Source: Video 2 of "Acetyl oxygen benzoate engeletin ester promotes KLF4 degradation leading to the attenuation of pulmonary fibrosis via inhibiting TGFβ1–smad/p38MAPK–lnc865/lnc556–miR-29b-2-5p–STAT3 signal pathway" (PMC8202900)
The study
The authors test AOBEE, a chemically modified form of engeletin, in bleomycin-treated mice and in cultured mouse L929 fibroblasts stimulated with TGFβ1 (5 ng/mL for 72 h), a cell model of pulmonary fibrosis. They also study two long non-coding RNAs, lnc865 and lnc556, using siRNA knockdown.

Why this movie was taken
It appears to belong to the wound healing assay. L929 cells in a 96-well plate were scratched and imaged automatically in an IncuCyte S3. The image is a single greyscale transmitted-light view with no fluorescent marker; the scratch is the horizontal cell-free band. The caption gives only the video number, so the condition is unsure: with three videos, this may be untreated, TGFβ1 alone, or TGFβ1 plus AOBEE (24 µg/mL), and an siRNA condition cannot be excluded. There are 33 frames; no clock, frame interval or scale bar is given.

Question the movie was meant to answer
How do the fibroblasts at the scratch edges behave over time in this condition, for comparison with the other conditions?

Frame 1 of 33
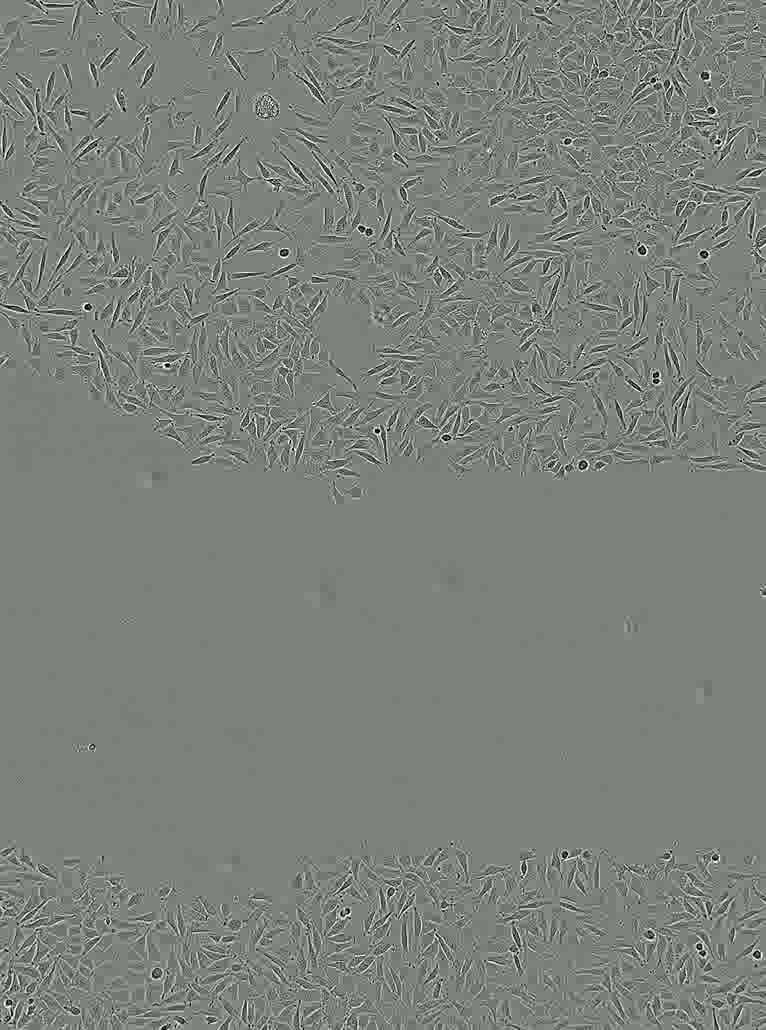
L929 fibroblasts, a mouse connective-tissue line, have just lost their neighbours along a scratch and now border bare plastic. Fibroblasts normally crawl by pushing out actin-rich protrusions, gripping the substrate through integrin adhesions and pulling the rear forward with myosin. They hold each other only loosely, so a gap usually fills by cells moving individually or in streams, with division adding numbers behind them. TGFβ1, acting through Smad signalling, is known to push fibroblasts toward a contractile, matrix-producing myofibroblast state and often alters their motility; the assay asks whether AOBEE or the lncRNAs change that response. This movie's condition is unknown, so one frame cannot show any treatment effect.

The wound is still fresh: almost no attached cells lie in it, and many edge cells lie along the cut or at mixed angles, so they have probably not yet polarised, though compression could hide thin lamellipodia. At one end both edges are set back, making the wound there up to about a quarter wider, so those cells have farther to go. The sheets behind are mostly spindle-shaped, well-spread cells in small aligned patches, with looser areas in the upper sheet that leave room to move. Scattered round cells, including a close pair, are probably dividing, although some may be detaching or dying. One round, flat, granular body in a loose part of the upper sheet, about twice as wide as a rounded cell, is probably a giant or vacuolated fibroblast.

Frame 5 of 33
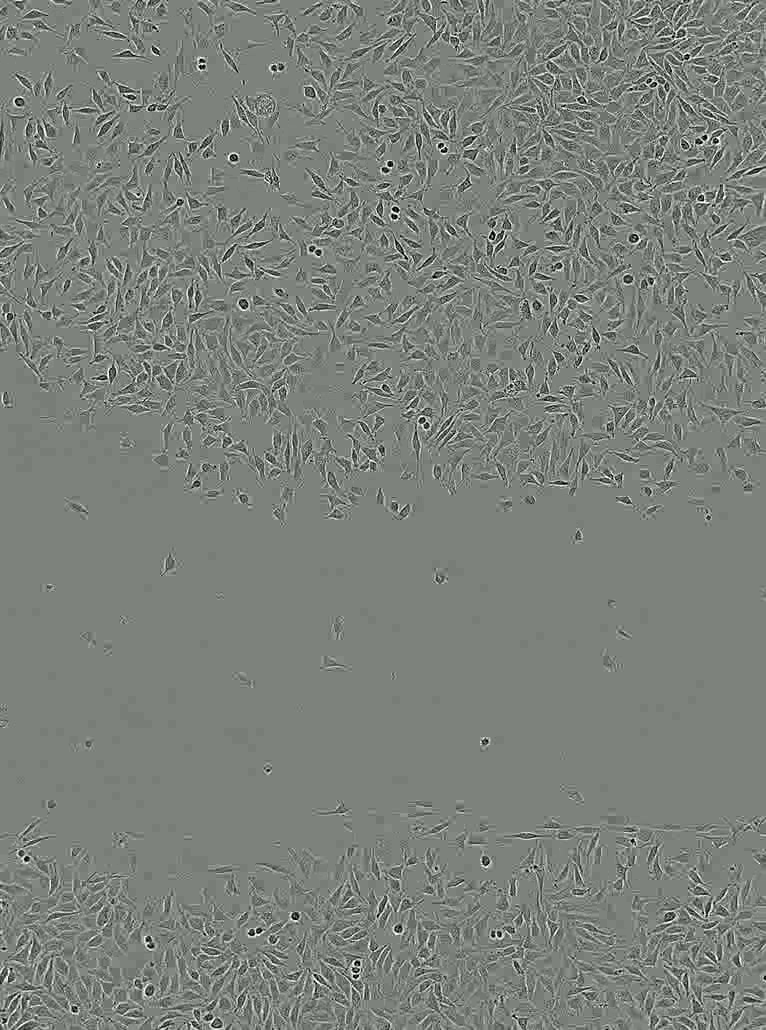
The fibroblasts have begun closing the wound from both sides, but only by about one cell length. They advance as loose individuals: the once clean upper margin is now ragged, with several edge cells separated from the sheet and some pointing into the gap, so polarisation is under way. Along part of the lower margin, thin cells instead line up parallel to the cut, perhaps guided by a groove the scratching tool left in the plastic.

Isolated cells now sit deep in the gap. Several appeared there while the margins had barely moved, and blurred bodies, out of focus and so probably floating, lay over the gap at frame 1. They are therefore more likely dislodged cells that settled and reattached than migrants from the edge; some have since spread.

Behind the margins, round cells and tight pairs become more common from frame 3, and they change from frame to frame, which supports division over death for most. Many cells also become shorter and more angular, and the bare patch in the upper sheet is filling, probably through both crowding and migration.

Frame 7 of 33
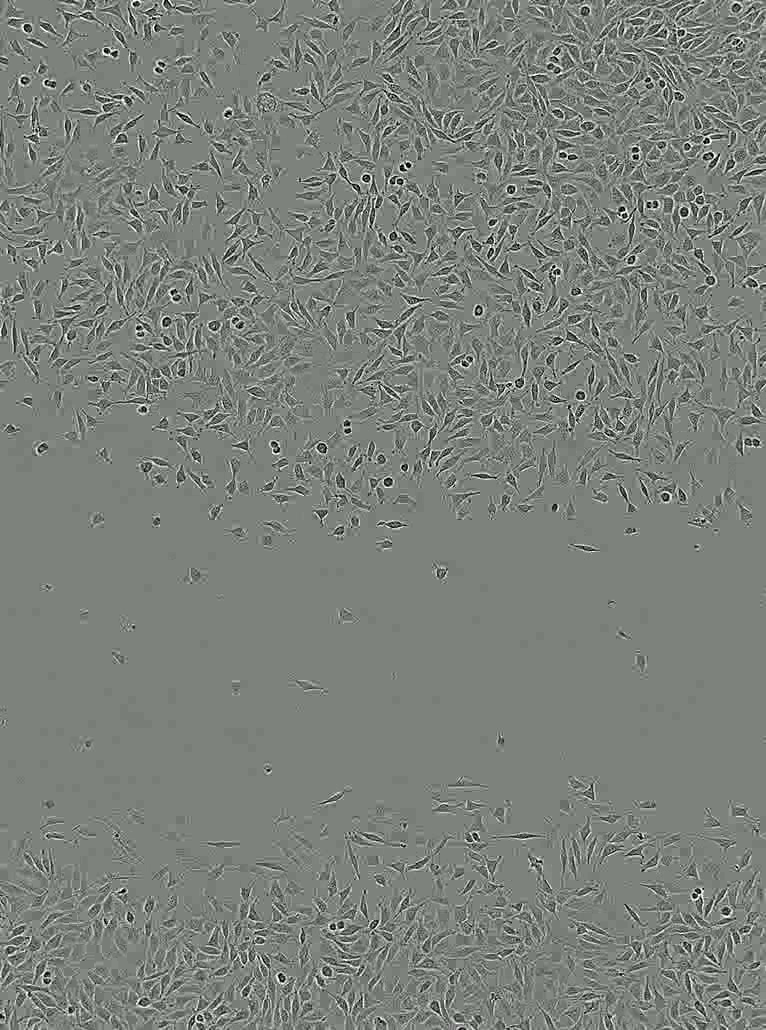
The fibroblasts keep closing the wound slowly, by loose individual crawling and not as a joined front. Along the upper margin, single cells and small groups have moved about another cell length into the gap, many with short, angular bodies and several protrusions, which fits cells still exploring directions.

At the lower margin, the line of cells parallel to the cut is breaking up, and some cells now lie beyond it. If a groove guided them, it was only a weak, temporary barrier.

The isolated cells in the gap crawl in differing directions, some sideways and some barely moving. With no neighbours to block them on any side, they probably lack the contact cues that bias edge cells toward open space.

Round cells and tight pairs are now more numerous, including near the upper margin, and most change position or form from frame to frame. Division is therefore probably adding cells close to the wound, so closure here cannot be read as migration alone.

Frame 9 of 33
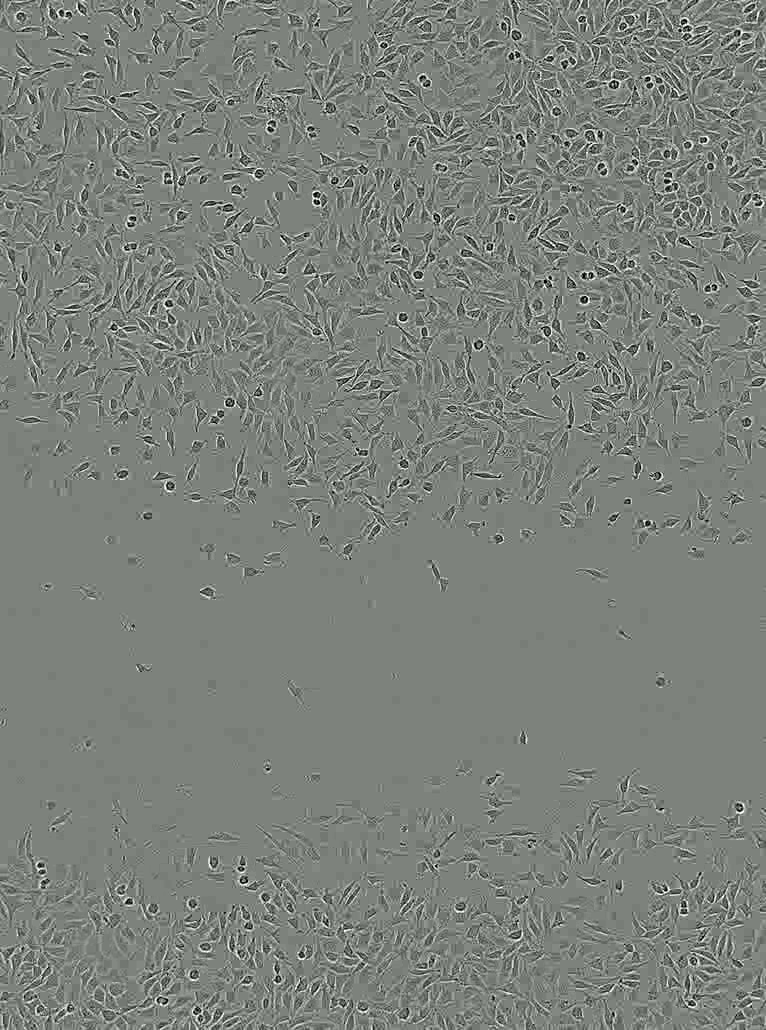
The fibroblasts are now seeding the wound by division as well as crawling into it. Near the upper margin, an isolated cell that was spread at frame 7 rounds up at frame 8 and is replaced at frame 9 by two elongated, touching cells, as expected of mitotic rounding and daughters respreading. This strengthens the division reading for other round cells, and shows that a fibroblast can divide without a sheet around it.

The upper edge gains roughly half a cell length, mostly as a loose central bulge, while the lower edge advances unevenly and still has some cells lying parallel to the cut. Isolated gap cells mostly hold a heading for several frames, moving about a third to half of a cell length per frame, but many headings run sideways along the wound. They are polarised, yet little biased toward the far edge. Several tiny objects there stay fixed, so some of the barely moving cells noted earlier may be debris or dead cells.

In the densest part of the upper sheet, a compact patch of short, angular cells persists, probably from local proliferation and crowding.

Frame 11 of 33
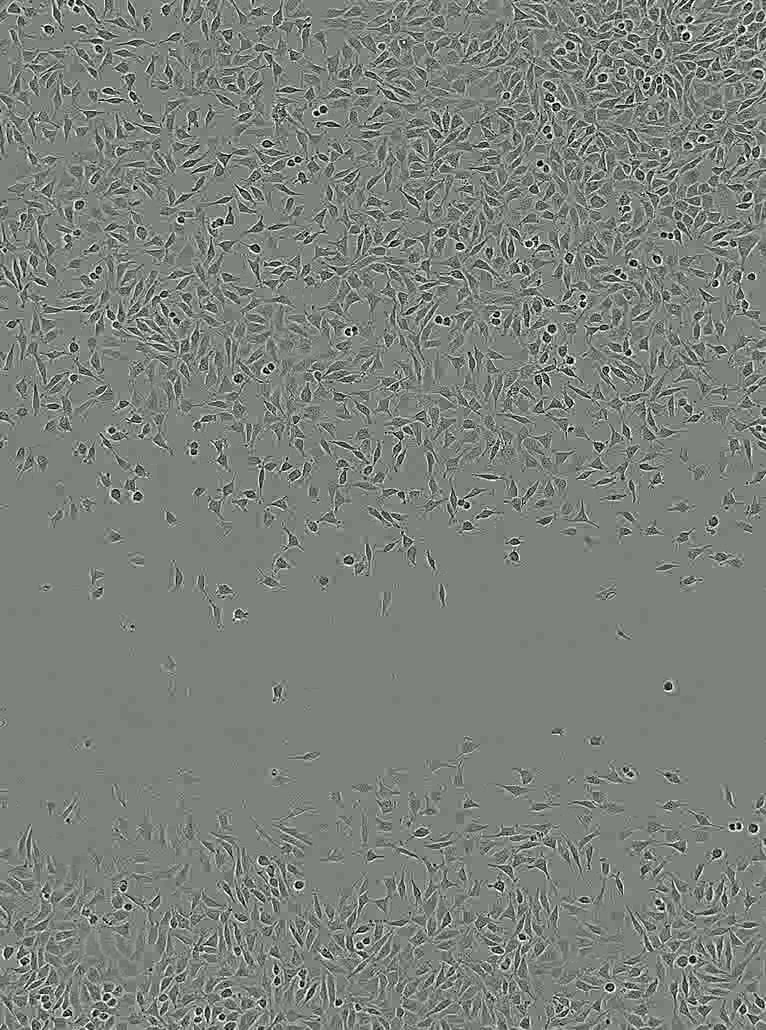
The fibroblasts are now filling the outer parts of the wound, with scattered cells beyond both margins becoming more numerous while the centre stays nearly empty. On the upper side, individuals and short chains have gone roughly one more cell length in, so the earlier central bulge stands out less. The lower front is made of separate, many-pointed cells that have left the sheet. It lies farther back at one end of the wound, but the cut was wider there from the start, so this is partly a longer distance to cover.

Division continues to feed this spread. The two elongated daughters seen at frame 9 have parted but remain close, suggesting short-range dispersal. Another cell ahead of the upper margin probably divides: a spread cell is replaced by a tight round pair at frame 10, then by elongated neighbours. Deeper in, a lone cell spreads and then rounds brightly, perhaps entering mitosis, though detachment is possible.

Other gap cells keep travelling sideways, so weak inward bias, not immobility, probably limits closure. Whether treatment contributes cannot be judged.

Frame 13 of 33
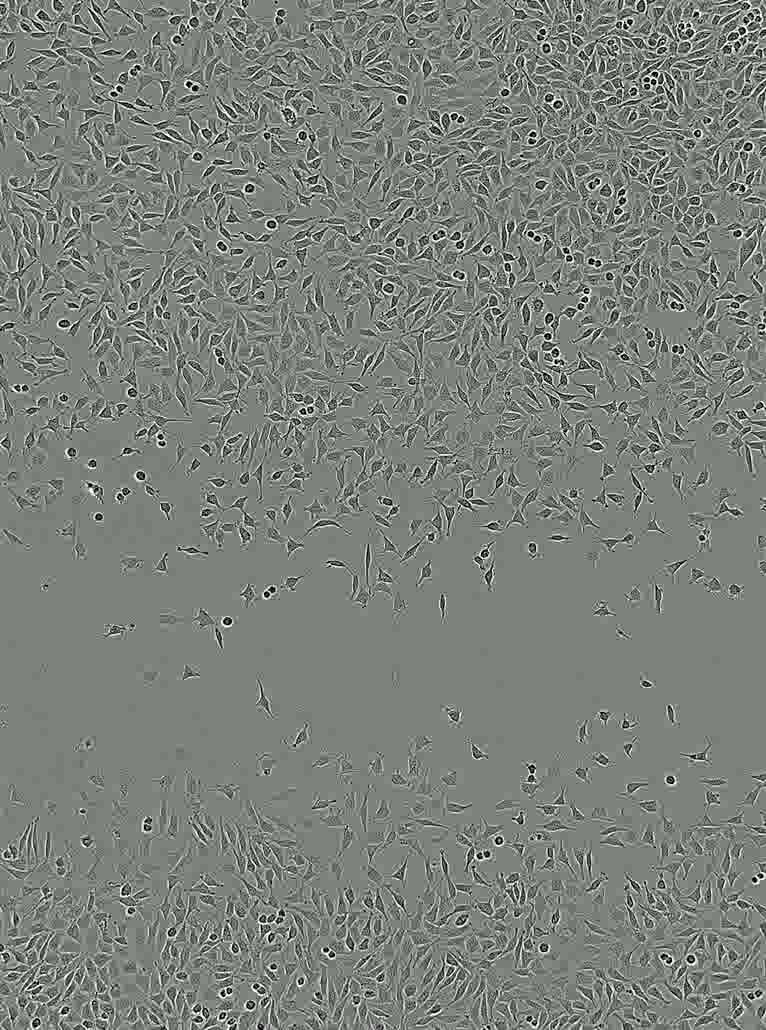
The fibroblasts are narrowing the wound from both sides, and division within the gap is now clearly part of this. The lone cell that rounded brightly at frame 11 becomes a tight pair at frame 12, and by frame 13 two spread cells lie a short distance apart near that spot. This favours mitosis over the detachment left open earlier, with the daughters soon regaining adhesions and crawling apart. A round pair ahead of the upper margin is probably another division.

Along the lower margin, a loose group of angular cells lies well ahead of the sheet in the narrower half of the wound; migration and division probably both contribute. At the wider end the front is still farther back, but its cells have come a broadly similar distance from their own starting edge, and several elongated ones point into the gap.

In the upper sheet, round cells and pairs remain numerous. Some cluster beside small bare patches in successive frames, so a few may be weakly attached or dying. The large granular body seen since frame 1 has contracted from a flat disc into a small, bright, lobed one, so that cell is probably rounding up or dying. The wound centre is still largely uncolonised.

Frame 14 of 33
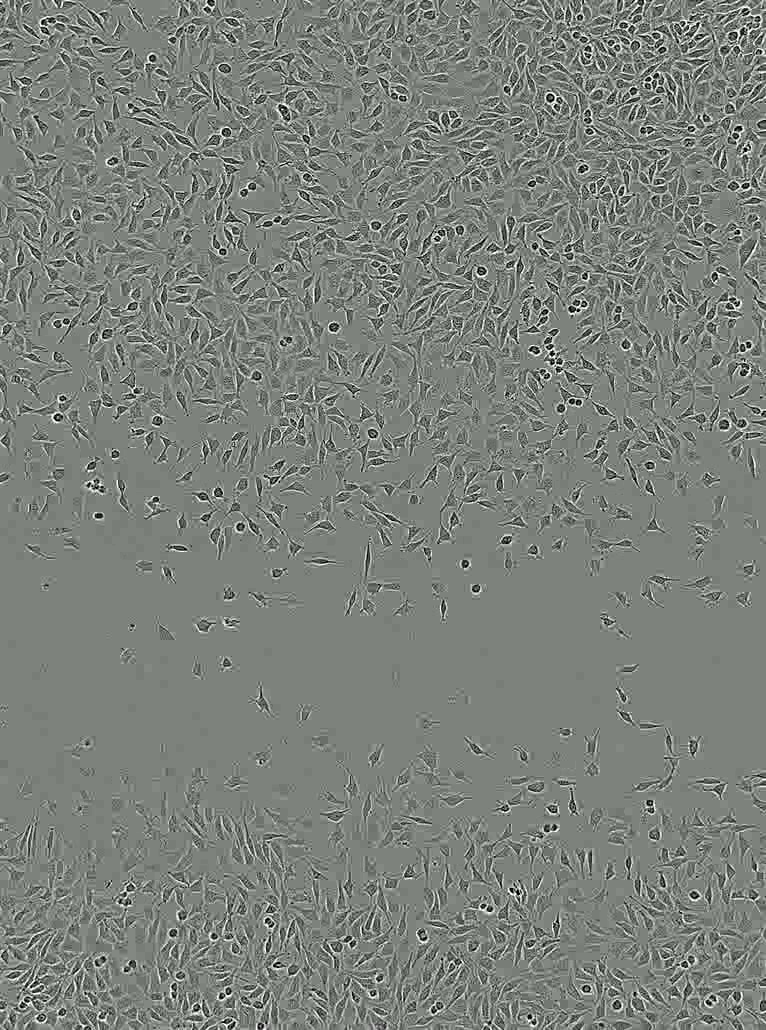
The fibroblasts put single cells most of the way across the wound in one place. In the narrower half, a broken string of separate cells now runs from the upper edge group to the lower one. At frame 13 only a few cells lay there, so both edges probably contributed. The spaces between the cells show a loose alignment of individuals, perhaps touching and following one another, with no joined sheet; elsewhere the centre stays almost empty.

Division keeps supplying the front. The round pair ahead of the upper margin at frame 13 is replaced by two elongated, touching cells, supporting that reading. In the dense upper sheet, many round pairs have likewise given way to spread cells, with new ones appearing elsewhere.

Not all round cells turn over this way. The cluster by the small bare patch persists and includes smaller bodies, and a clump and a nearby round cell at the upper margin hardly move. Some of these are probably weakly attached or dying.

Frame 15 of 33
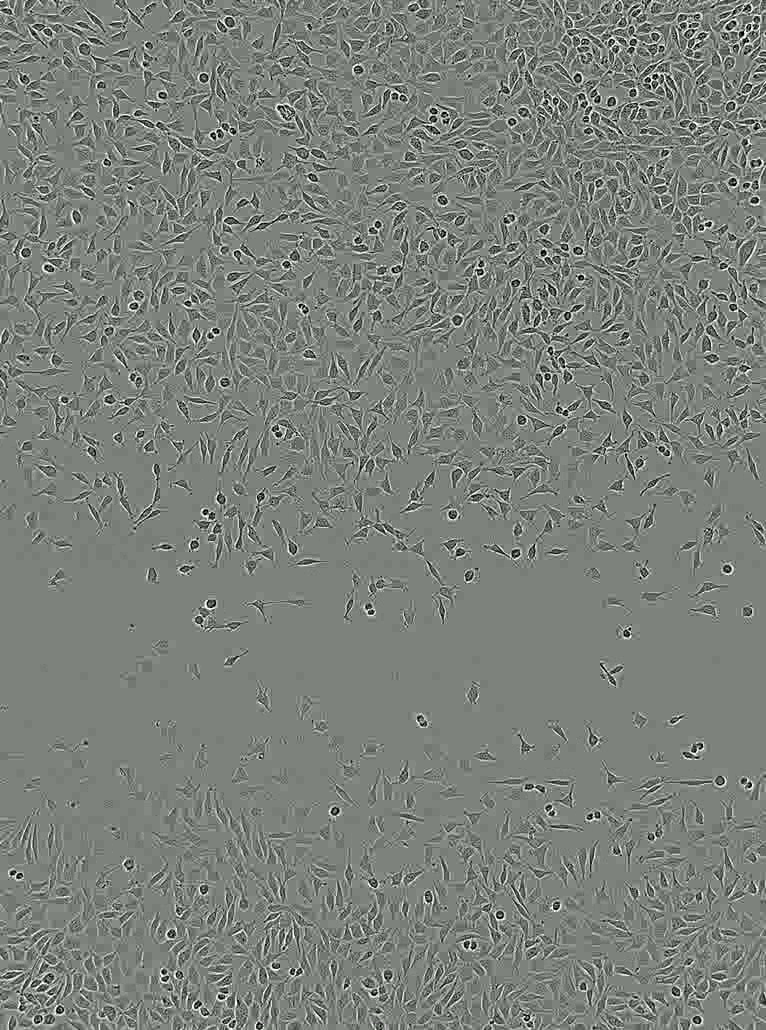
The fibroblasts have lost the apparent near-bridge of frame 14. Its string has broken into separate cells, some moved sideways or changed shape, so it was a chance alignment of individuals and not lasting contact. Weak cell–cell adhesion, with each cell following its own heading, probably explains this, and the edges themselves gain little over the interval.

Division within the gap continues. Near the lower side, a spread lone cell is replaced by a tight round pair, and another pair appears close to where an angular cell lay by the lower margin in the narrower half. A third forms in the small group ahead of the upper edge. Rounding cells briefly give up most of their adhesions, so each division probably pauses migration before adding two crawlers.

In the upper sheet, the round cluster by the bare patch has loosened, with fewer round bodies and more spread cells nearby. This weakens my earlier suggestion of dying cells, favouring recent division for many, though some may have detached.

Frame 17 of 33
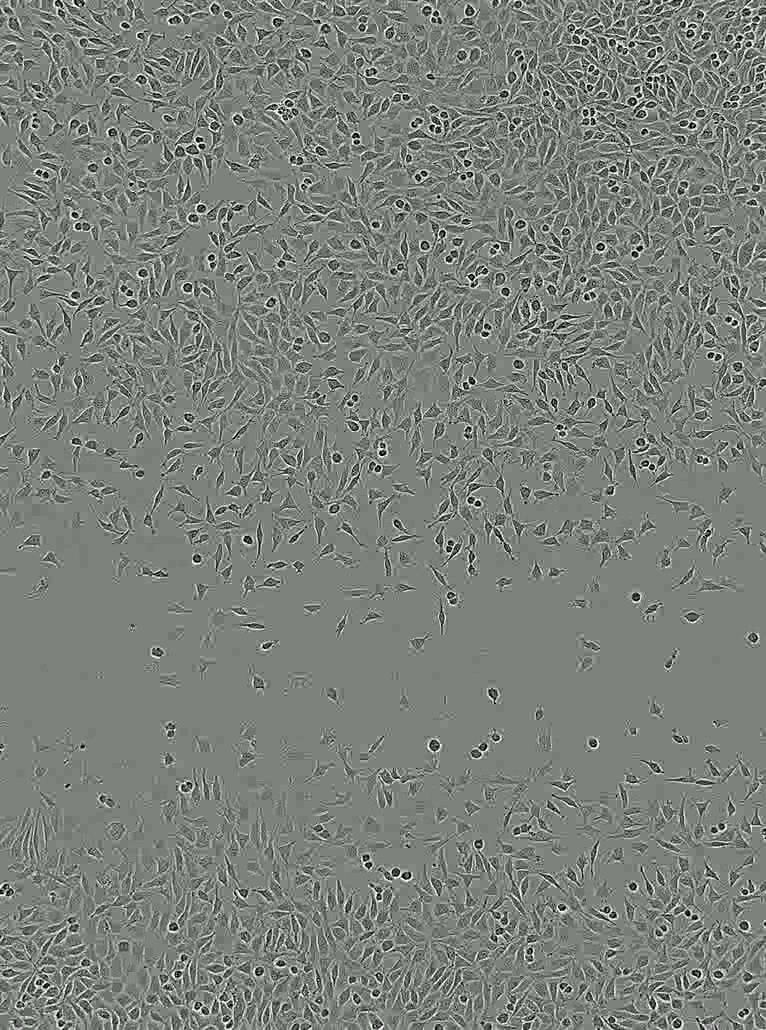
The fibroblasts are adding cells faster than they are closing the wound. Both outer zones become better populated, the lower margin mainly through loose angular cells near its middle, but the foremost cells gain little and the centre stays sparse. Daughters probably take up nearby space first, with little persistent travel inward.

Behind the upper margin, a group of tight round pairs at frame 16 gives way to spread cells at frame 17, and another pair becomes two short, separated cells. Such turnover fits cytokinesis followed by quick re-adhesion. In the gap, a lone spread cell barely moves, then rounds up at frame 17, probably entering mitosis. Two other large round cells near the lower edge may be doing the same.

In the densest upper sheet, some clusters of round cells persist across all three frames. Crowding may slow respreading or leave cells on top of neighbours; poor attachment or death remains possible, so counting round cells would overestimate division.

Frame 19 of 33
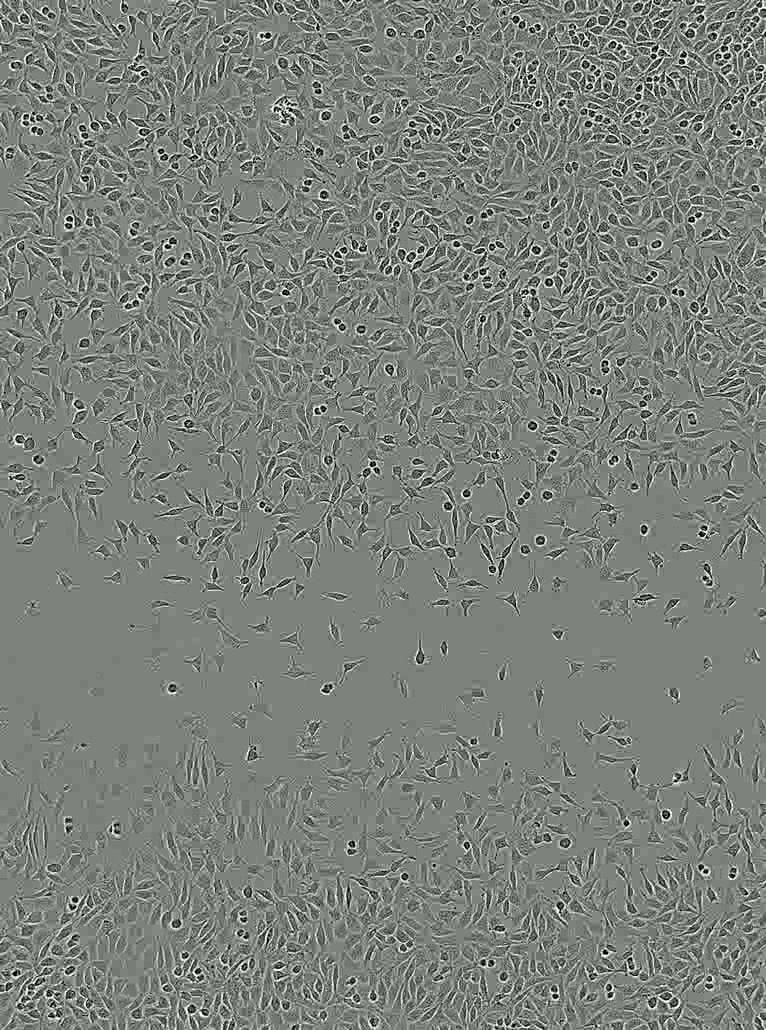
The fibroblasts are now colonising the middle of the wound, with division supplying some of the cells: counts in the middle band rise by about half over two frames. The lone gap cell that rounded at frame 17 becomes a tight pair at frame 18, then separated spread cells at frame 19, as expected of mitosis. Another spread gap cell toward the wider end probably follows the same course, and the two large round cells near the lower edge give way to pairs or angular cells, so they were probably dividing too.

Both margins also gain a little. Cells ahead of the upper edge fan inward, while at the wider end of the lower margin a bundle of elongated cells lines up pointing into the gap, probably polarised crawling side by side. Contacts across the centre remain sparse.

In the upper sheet, round pairs keep turning over. The large granular cell, flat at frame 1 and contracted by frame 13, has become a bright, lumpy clump of small bodies in the same place. This looks more like one abnormal cell fragmenting, perhaps with neighbours on top, than division, so it is weak evidence for any wider death.

